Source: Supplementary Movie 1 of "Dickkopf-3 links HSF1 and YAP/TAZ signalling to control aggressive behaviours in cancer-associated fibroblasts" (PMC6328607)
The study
The authors grow mouse breast tumours from cancer cells mixed with cancer-associated fibroblasts (CAFs), with or without the gene Dkk3, and test what DKK3 in the fibroblasts does in culture and in living animals.

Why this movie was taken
It is the wild-type condition (CAF-WT, Dkk3 intact), to be compared with a matching movie using Dkk3-knockout CAFs. TS1 mouse breast cancer cells (red, membrane-targeted mCherry) and CAF-WT (green, GFP) were injected together into CD-1 nude mice and imaged under anaesthesia. Methods describe a mammary imaging window; the movie legend says the tumour grew subcutaneously. Blue is the second-harmonic signal from collagen fibres, which needs no label. Single panel; white arrows were added by the authors to mark areas of interest. The legend gives one image every 15 min (Methods say about 10 min, for 2 h); 10 frames, no printed clock. Whether each frame is one plane or a projection is not stated. Scale bar 50 µm.

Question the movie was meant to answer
Over the recording, what do the cancer cells and fibroblasts do in this living tumour, and where, relative to each other and to the collagen?

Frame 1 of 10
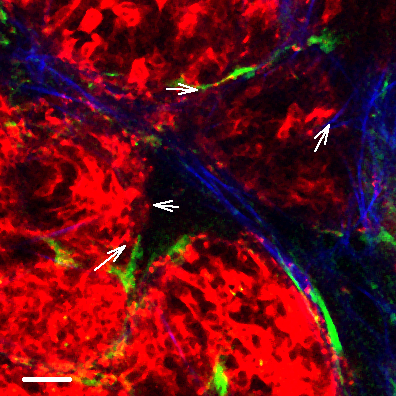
This breast tumour is built of TS1 cancer-cell nests divided by a collagen-rich stroma, where the co-injected fibroblasts mostly sit. Membrane mCherry shows cancer cells packed tightly in the lower nests, around dark spaces that are probably cell interiors or unlabelled host cells; the upper right nest is dimmer, perhaps sparser or deeper. Thick collagen bundles run between nests and curve around the lower one, while a few thin fibres reach into the cancer-cell mass.

The GFP-labelled CAFs are mostly stretched along nest margins: one hugs the curved border beside collagen, another forms a thin strand beneath the upper nest, and branched cells stand where the lower nests meet. The dark gap between nests lacks strong signal, so it could be unlabelled stroma, a vessel or fluid-filled space.

In other tumours, activated fibroblasts deposit, pull on and align collagen, and can open paths or lead cancer cells along them. DKK3 is a secreted protein of the Dickkopf family, many of which modulate Wnt signalling; here the fibroblasts retain it. The movie asks whether cells move at these borders, and whether cancer cells follow CAFs or fibres. A single frame shows contact and alignment, but not yet migration, pulling or invasion.

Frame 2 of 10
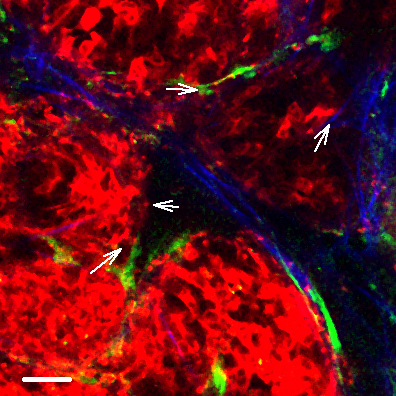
A fibroblast, or part of one, begins to show beside the border of the upper nest. A GFP-positive lobe about 10 µm across appears just beneath the thin end of the CAF strand, where the previous frame had only the tapering strand itself. It could be a protrusion put out from the strand or a separate small cell rising into the plane. A CAF among the collagen at the far right also brightens, so a slight change of focus cannot be excluded.

Elsewhere the tumour's architecture holds. Cells and collagen shift together by only 1 to 2 µm, as expected from tissue drift, and the CAF lining the curved nest stays pressed between collagen and cancer cells. Any pulling by fibroblasts is too slow or too balanced to rearrange the matrix visibly in about 10 to 15 minutes. The branched CAF at the junction of the lower nests keeps its body and arms in place. Beside it, the left-hand nest keeps its packing, and the dark slit near its edge has not opened. I see no cancer cell crossing the gap or following a CAF yet.

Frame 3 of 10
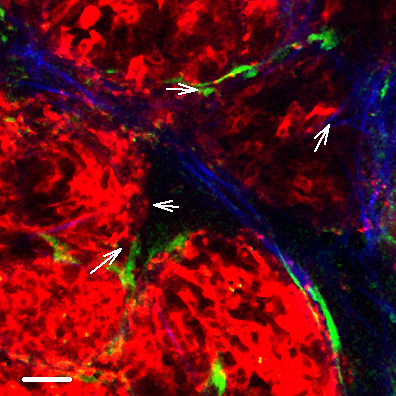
The GFP-positive lobe beneath the upper nest becomes more distinct over this interval, turning into a compact patch below the strand with only a thin dim line between them. The strand keeps its course, so the patch is either a protrusion folding away from it or a small fibroblast lying against it. The strand's other, thicker end also carries a GFP-positive lobe that brightens slightly, perhaps from local spreading or from cell material entering the plane.

The cancer cells of the left-hand nest reshape only slightly. Once the shared tissue drift of 1 to 2 µm is allowed for, their outlines change no more than those in the other nests, and the slit near the edge keeps about the same size. Tight cell-cell contacts probably hold the nest together on this time scale.

The branched CAF keeps its arms at the nest junction, and the lining cell stays against collagen. In the dimmer nest, a cancer cell's tip may reach slightly further toward a thin collagen fibre, which needs later frames to confirm. No cell visibly crosses the gap.

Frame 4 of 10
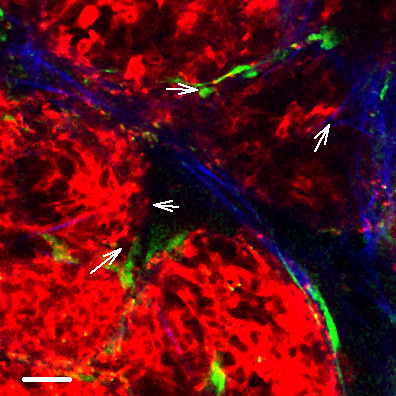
The CAFs now show the clearer edge activity, though their positions still hold. Beneath the upper nest, the small GFP-positive lobe under the strand rounds into a compact knob while the strand's body stays in place; it could be a retracting protrusion, a bleb or part of another fibroblast. At the junction of the lower nests, the CAF arm facing the gap looks broader, with faint GFP reaching further into the dark space, while the neighbouring upright arm is dimmer and its visible tip ends a few micrometres lower. This would fit one fibroblast arm probing the gap while the other draws back, but a slight change of focal depth could also do it.

In the left-hand nest, rounded dark spaces beside the curved strand become more distinct, but the slit near the edge hardly changes, so I see no real loosening of the packing. Dark spaces widen slightly in the lower nest, which makes a focal contribution more likely. The gap-facing margin has moved by no more than 1 to 2 µm, too little to call an advance. The cancer-cell tip near the thin fibre brightens but shows no clear further extension. Collagen bundles keep their course.

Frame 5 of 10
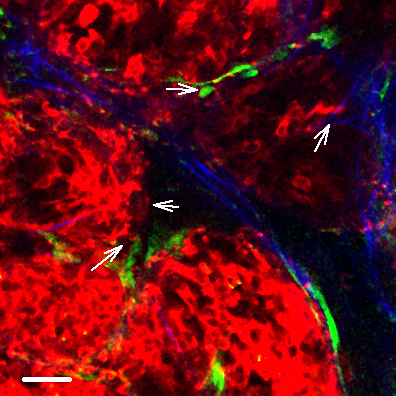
The clearest candidate for directed movement is now in the dimmer nest, where a cancer cell's mCherry-positive tip reaches about 4 to 5 µm further along the thin collagen fibre and overlaps its signal. This revives the possible extension seen in frame 3. The cell is probably stretching a protrusion along the fibre, using it as an adhesive track, but its body has not clearly followed.

Beneath the upper nest, the GFP-positive knob persists and lengthens into a tilted oval beside the fixed strand. Retraction or a short-lived bleb, as I suggested for frame 4, therefore looks less likely than a small fibroblast or a lasting protrusion. At the lower nest junction, the upright CAF arm regains only a little of the brightness it lost, and its neighbour facing the gap stays extended. A partial withdrawal of the upright arm is therefore as likely as a focal change.

The streaming cancer cells in the left-hand nest keep their overall arrangement, with slight changes in outline near the CAF junction. They do not enter the gap, and the collagen bundles hold their course.

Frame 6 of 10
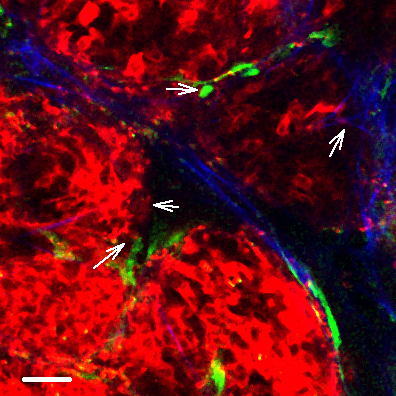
The cancer cell by the thin collagen fibres in the dimmer nest gives further, still modest, support for fibre-guided protrusion. Its elongated body stays where it was, while faint mCherry signal now reaches the point where the thin fibres meet. The authors' arrow moves to this site too. The cell is probably extending a thin process along collagen, gripping it through integrin adhesions, but a second cell or a fibre segment coming into focus could look the same.

The GFP-positive knob beneath the upper nest is brighter and fuller but has not travelled, which again favours a small fibroblast or stable protrusion over a passing bleb. At the lower nest junction, the CAF arm facing the gap is slightly dimmer but keeps most of the GFP it gained in frame 4, and its faint fan still reaches into the dark space. A protrusion held for about half an hour is more likely to be anchored than merely flickering.

The lining CAF stays pressed between collagen and the curved nest, with mCherry-positive material beside it but no clear crossing. The left-hand nest's margin has not advanced beyond measurement error.

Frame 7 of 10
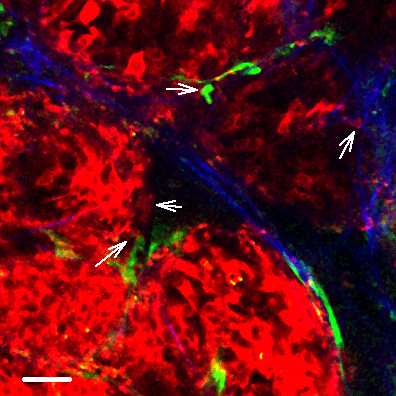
The mCherry-positive material on the thin collagen fibres now reaches about 13 µm further along, close to the thick collagen at the nest's edge, while the elongated cancer-cell body stays behind. A third successive step in one direction makes fibre-guided movement more convincing than focal flicker. The leading part looks like a small outline with a dim centre, joined by a narrow neck to the spot that appeared at the fibre junction. This could be a second, small cancer cell stretched along the fibre, with its rear still held at the junction, or the swollen end of the process I proposed for frame 6. No CAF is visible directly ahead of it.

Beneath the upper nest, the GFP-positive knob changes from an oval to a forked shape with an arm of several micrometres pointing away from the strand. Such remodelling suggests a small fibroblast extending actin-driven protrusions, not a fixed lobe.

At the left-hand nest, a faint mCherry edge may bulge a few micrometres into the gap, too little to call invasion yet. The lining CAF and collagen bundles remain in place.

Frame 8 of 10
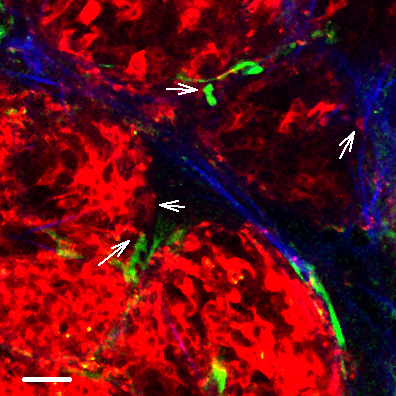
The left-hand nest is now pushing cells slowly into the gap. The faint mCherry bulge suspected in frame 7 is fuller and about 2 µm further out relative to its own nest, and the authors' arrow moves with it. Its smooth, broad front suggests one or a few cancer cells advancing together, pushed from behind or crawling, rather than a thin invasive process. Just below, mCherry-positive material that already lay beside the upright CAF arm now spreads over its tip. The neighbouring CAF arm sharpens into a thin, straight process, with its GFP fan still in the gap beside the bulge. The cells could be adhering to the fibroblast or simply converging, and nothing yet shows the CAF leading them.

Beneath the upper nest, the small fibroblast loses its fork and becomes a rod, about 3 µm further from the strand, which fits slow crawling. On the thin fibre, the leading cancer-cell signal reaches the thick collagen, loses its neck and advances only about 3 µm, while the tip of the elongated cell behind dims and draws back. A rear letting go would do this, but the fibre's own signal also fades, so part of the link may have left the plane. Nest outlines change widely too, and these small displacements remain provisional.

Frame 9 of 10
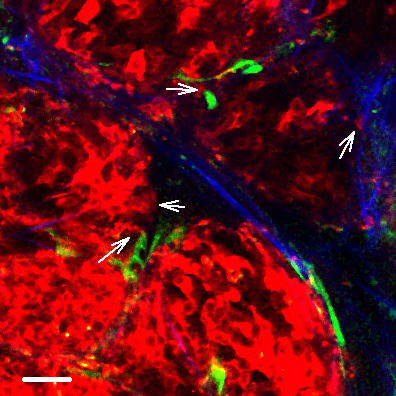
The small fibroblast beneath the upper nest is now the best case for whole-cell movement. Its GFP-positive body shortens from a rod to a teardrop: relative to the surrounding tissue, the end nearest the strand pulls in by about 8 µm, while the opposite end moves about 4 µm further away. This looks like one step of a crawl, with the rear probably released and drawn in by actomyosin contraction after the front has gripped. The strand holds its course and the tissue as a whole shifts slightly the other way, so drift alone cannot explain it. At the strand's thick end, a GFP-positive lobe that has brightened steadily since the start is now about as bright as the strand, so this CAF too is probably spreading or rising into the plane.

The cancer-cell bulge from the left-hand nest fills with stronger mCherry, but its front advances by only about 1 µm. More of the cells may be entering this plane behind a slow edge. Just below, an mCherry-positive arc extends further over the upright CAF arm, whose tip reaches 1 to 2 µm higher once drift is removed. That supports sustained contact, though not which cell leads.

The faint GFP fan reaches no further into the gap, and the leading cancer-cell signal on the thin fibre stays at the thick collagen, perhaps held up there.

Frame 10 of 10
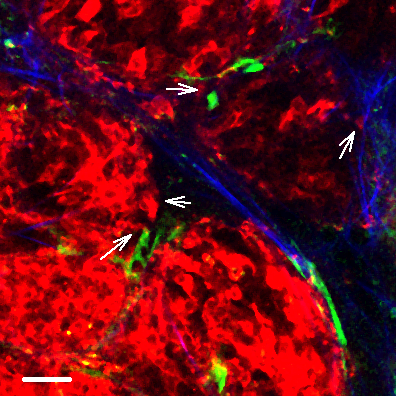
The bulge at the left-hand nest's margin now resolves into a distinct cancer cell, with a bright mCherry body lying along the gap edge and its tapered lower end pointing toward the CAFs. Its front is only 1 to 2 µm further out, so the cell probably moved into this plane or along the margin instead of breaking into the gap. Just below, the upright CAF arm and the mCherry-positive material at its tip shift upward, but most of this is shared with the surrounding tissue. The arm itself extends by no more than about 1 µm, while cancer-cell signal over its tip grows again. Contact is therefore maintained, but the joint shift is no evidence of pulling.

The small fibroblast beneath the upper nest turns more upright and moves only about 2 µm further from the strand, so the step in frame 9 has slowed. The leading signal on the thin fibre stays at the thick collagen.

Overall, motility with intact Dkk3 is local. Cancer cells advance by micrometres at a nest border, one small fibroblast crawls about 15 µm, and the main collagen bundles keep their pattern while the whole tissue drifts. Whether that depends on DKK3 needs comparison with knockout tumours.

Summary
In this tumour, CAFs line cancer-cell nests beside collagen, while a few cells at the nest borders move. Times assume 15 min per frame. The whole tissue drifts during the recording, by about 6 to 14 µm, so distances here are relative to nearby tissue and uncertain by 1 to 3 µm. From 0 to 45 min the layout held, a small GFP-positive body appeared beneath the CAF strand (by 15 min), and a CAF arm spread a faint fan into the gap (by 45 min). From 60 to 105 min (frames 5–8) mCherry-positive material extended about 20 µm along thin fibres to the thick collagen, where it stalled; it may be a process or a small separate cell. The small CAF sent out an arm at 90 min and crawled about 15 µm from the strand between 60 and 135 min, fastest at 105–120 min. The left nest's margin crept about 7 µm into the gap, mostly after 75 min. Actin-driven protrusion and actomyosin contraction probably drive these moves. Collagen bundles kept their pattern, but several structures changed focus, including the thin fibres.

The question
Partly answered. Cancer cells move locally at a nest border beside CAFs (frames 7–10) and along thin collagen (frames 5–8). One small CAF changes shape and crawls into the neighbouring nest region (frames 6–10), a second holds a protrusion in the gap, and the lining CAF stays put against collagen throughout. This fits cancer cells and CAFs being motile in the same tumour regions, close to collagen. The movie does not show CAFs leading cancer cells, sustained invasion, or collagen being remodelled by an identified cell. In the matching knockout movie, nests and CAFs largely keep their shapes and positions once drift is allowed for. That agrees with lower motility, but one field per genotype, with different layout and focus stability, cannot show that DKK3 is responsible.

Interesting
First, cancer-cell material touches the upright CAF arm early and spreads over its tip in frames 8–10. The arm does not extend beyond its first-frame reach, and most of its late upward shift is drift. In other systems, E-cadherin/N-cadherin contacts let fibroblasts pull cancer cells (PMC5497824); contact is seen here, force is not. Confidence is moderate for contact and low for adhesion. Faster z-stacks, cadherin knockdown or laser cutting of the arm would test it.

Second, cancer-cell signal extends along thin fibres with no visible CAF ahead, then stops at thick collagen. In other mouse mammary tumours, invading cells line up along aligned collagen (PMC1781458), so fibres may guide movement while dense bundles block or redirect it. However, the thin fibres fade from frame 7, so focus could mimic part of the stall. Confidence is moderate for the movement and low for the barrier. Longer z-stacks with integrin or protease inhibition would help.

Third, the small CAF moves away from its strand, against the drift shared by the nests and collagen. This is the strongest evidence for active crawling, although it may first have risen into the plane. Confidence is moderate to high for movement and low for its cause. Tracking in registered z-stacks, with and without myosin inhibition and in several wild-type and knockout tumours, would test both.

